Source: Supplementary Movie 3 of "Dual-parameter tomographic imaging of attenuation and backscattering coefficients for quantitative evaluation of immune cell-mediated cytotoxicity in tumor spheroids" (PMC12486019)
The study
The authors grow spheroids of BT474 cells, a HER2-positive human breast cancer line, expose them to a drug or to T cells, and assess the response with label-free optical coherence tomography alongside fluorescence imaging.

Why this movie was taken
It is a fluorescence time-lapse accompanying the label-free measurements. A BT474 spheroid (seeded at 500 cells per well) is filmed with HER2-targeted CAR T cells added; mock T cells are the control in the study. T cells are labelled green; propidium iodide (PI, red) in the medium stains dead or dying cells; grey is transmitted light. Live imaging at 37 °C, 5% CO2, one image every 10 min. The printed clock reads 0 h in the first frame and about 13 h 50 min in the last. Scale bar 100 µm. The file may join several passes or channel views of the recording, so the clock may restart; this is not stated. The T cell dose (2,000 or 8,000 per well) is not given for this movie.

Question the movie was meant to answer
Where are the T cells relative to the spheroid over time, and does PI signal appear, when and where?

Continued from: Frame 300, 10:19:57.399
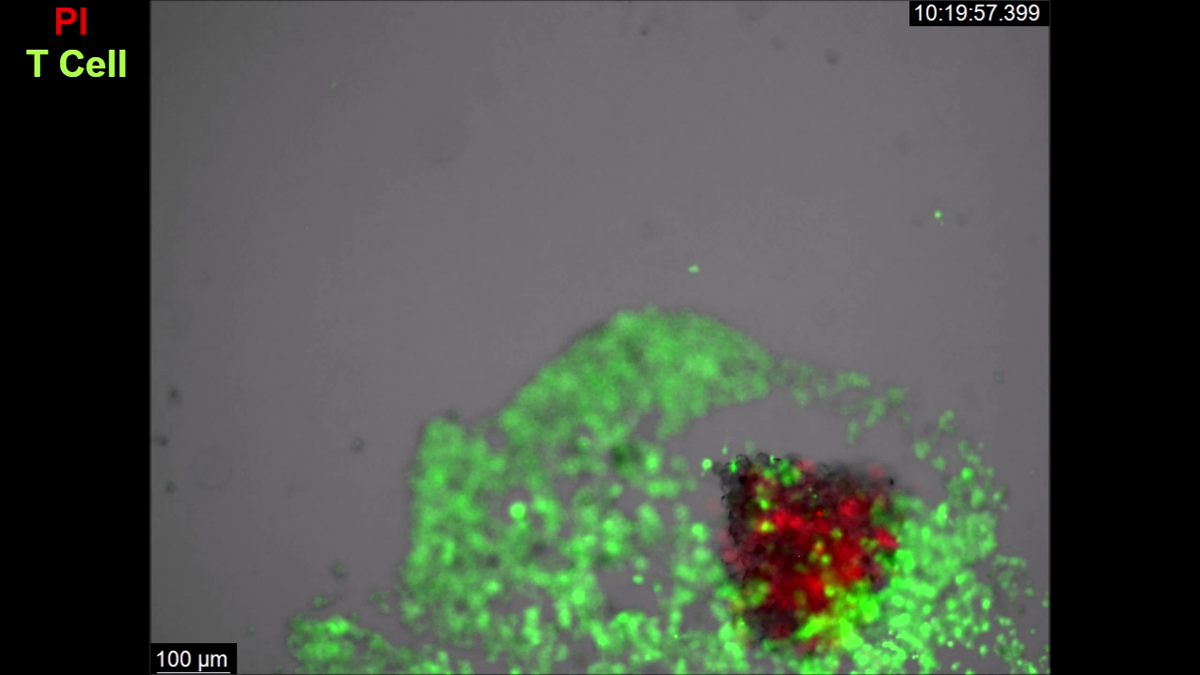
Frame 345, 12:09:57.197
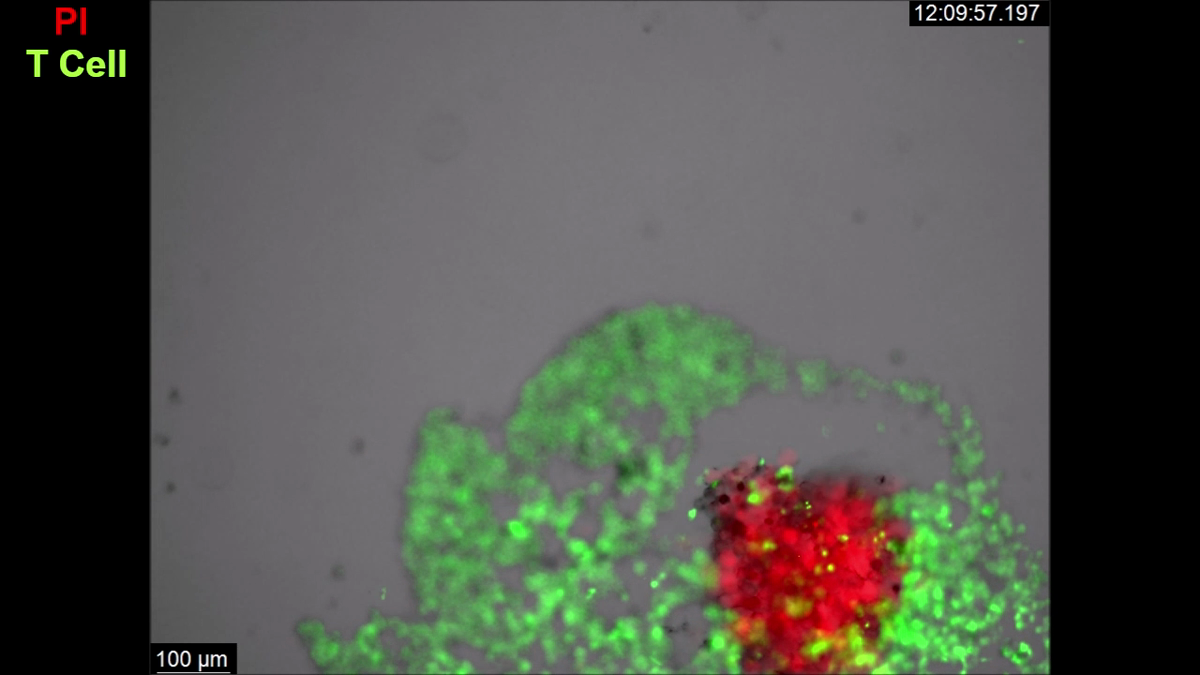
Membrane failure now extends through nearly all of the visible tumour, and its structure is loosening further. PI fills in steadily to about 11:50, then looks stronger and more continuous by 12:09; accumulating PI in cells already dead probably adds to the rise. The tip-side corner, still largely PI-poor at 10:19, gains signal clearly after about 11:20, with faint PI-positive cells bulging from its edge. I read its earlier sparing beside bound T cells as a delay rather than escape, though spreading damage could also have reached it.

The tumour's upper edge stays almost fixed while its visible body widens by some 15-17% and its lower end extends out of view. Features inside it spread apart by about 15% as well, faster than before, so this is real expansion. Swelling of dying cells and weakening cell-cell adhesion would explain it, though flattening or tilt could contribute. T cells still overlap the tumour, many as small specks mixed with PI, so some may be dying or fragmenting. Outside, T cells form a thin arch across the gap, still without contact.

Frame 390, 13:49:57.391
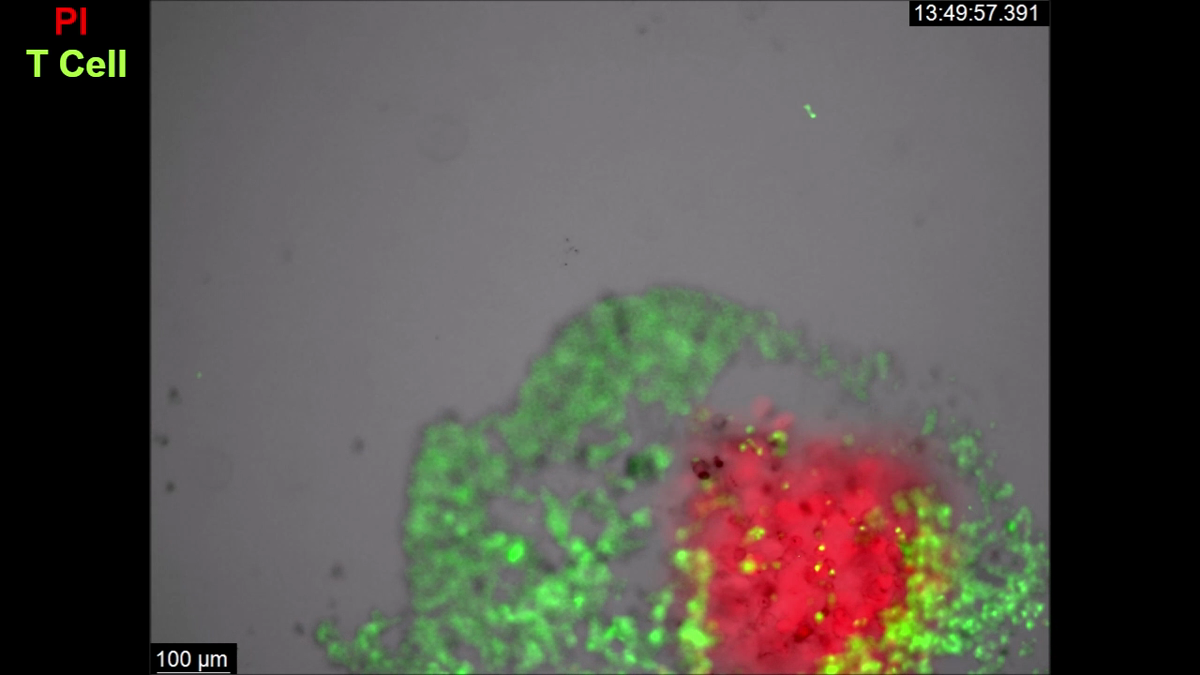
The dying tumour is now losing cohesion and spreading quickly, its visible width growing by about a quarter. T cells and dark debris at its tip move roughly 60 µm outward, somewhat faster after about 13:00, while the T cell specks over its middle move much less, so this is real expansion rather than rotation or drift. Swelling of permeable cells and failing cell-cell adhesion probably drive it. Flattening could contribute, and out-of-focus PI light exaggerates the new, diffuse margin. PI also fills most of the tip corner, supporting delayed death there rather than escape.

PI now overlaps the T cells packed on both flanks, so tumour material has probably spread above or below them, though some T cells may be dying. The crowd on the outer flank looks thinner and the arch across the gap breaks up, as weakly held cells would. T cell label is dimming throughout the field, however, so some of this thinning may be lost signal rather than lost cells. By the end, after hours of contact with sparse PI, nearly the whole visible tumour has lost membrane integrity, as expected of CAR T killing. The study's mock T cell film ends with less extensive PI and far less enlargement, which supports a CAR contribution, although display settings may differ between the films.

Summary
HER2-targeted CAR T cells should bind HER2 on BT474 cells and kill, mainly through perforin and granzymes; PI reports the late loss of membrane integrity. At 0 h the compact, 230 µm tumour had scattered T cells around it and no clear PI. By 1 h T cells clustered on one flank, and they later turned with the spheroid, indicating adhesion. From 2 to 4 h large T cell populations converged, probably mainly by settling or fluid movement, and packed against the lower half. When the tumour moved away at 4:30-4:50, bound clumps travelled with it while much of the crowd stayed behind. Very faint PI sites were present within the first hour and grew clearer from about 3:10. New sites accumulated singly to 7:30, some beside bound T cells. The tumour meanwhile began to loosen, widening by 8-9% from 6:20 to 7:30 while most of it was still PI-poor. PI sites merged from about 8:20, spread about twice as fast after 9:20, and covered nearly all the visible tumour by 12:10. The tumour then spread much further, so loosening began before widespread membrane failure and continued through it.

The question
The movie answers where and when partly, with clear overall timing. T cells were scattered at 0 h, attached to one flank by 2:50, massed beneath and beside the tumour by 4:50, and overlapping both flanks at 13:50. PI did appear: sparse spots at 4:50, scattered sites at 7:30, and nearly the whole visible tumour at 13:50. Contact therefore preceded widespread PI by many hours. In the companion mock T cell film, PI also appears sparsely in the first hours and is about as extensive at 7:30 (about 8% of the spheroid bright in each). The films diverge afterwards: at 13:50 about 95% of the CAR-treated outline is bright against about 60% with mock cells, and the mock spheroid only grows from about 220 to 250 µm, against a visible 380 µm here. Early PI is therefore not evidence of CAR killing; the later surge and expansion are better evidence. These are single spheroids with possibly different display settings and T cell numbers. Projection cannot separate surface T cells from infiltrating ones, PI cannot identify the dead cell type, and the tumour's lower end leaves the field.

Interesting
1. The tumour loosened from about 6:30, before most of it took up PI. Sublethal T cell hits, apoptosis before permeability, or flattening could explain it. I am confident of the expansion, not its cause. Caspase reporters, E-cadherin imaging and 3D volume would test this.

2. PI accelerated after about 9:20. Additive sublethal hits (shown in other solid tumour models, PMC8410835), serial killing, synchronized late permeability or spreading damage could explain this. I am confident of the rise, but not its cause, because PI also accumulates in dead cells. Perforin-deficient CAR T cells and replicate, identically displayed mock films would help.

3. The T cell-bound tip stayed largely PI-poor at 10:19 and gained signal clearly after about 11:20. Locally low HER2, nonproductive T cells, or simply slower death could cause the delay. I am moderately confident of the delay. HER2 staining and T cell calcium imaging in 3D would test this.

4. The detached T cell arch compacted into a coherent sheet, whereas mock T cells stayed dispersed around a nearly stationary spheroid. Activated T cells can aggregate through LFA-1 and ICAM-1 (PMC6143661), but settling in a tilted or curved well could also do this. The sheet is clear; adhesion is a guess. LFA-1 blockade, tumour-free wells and inert beads would distinguish them.

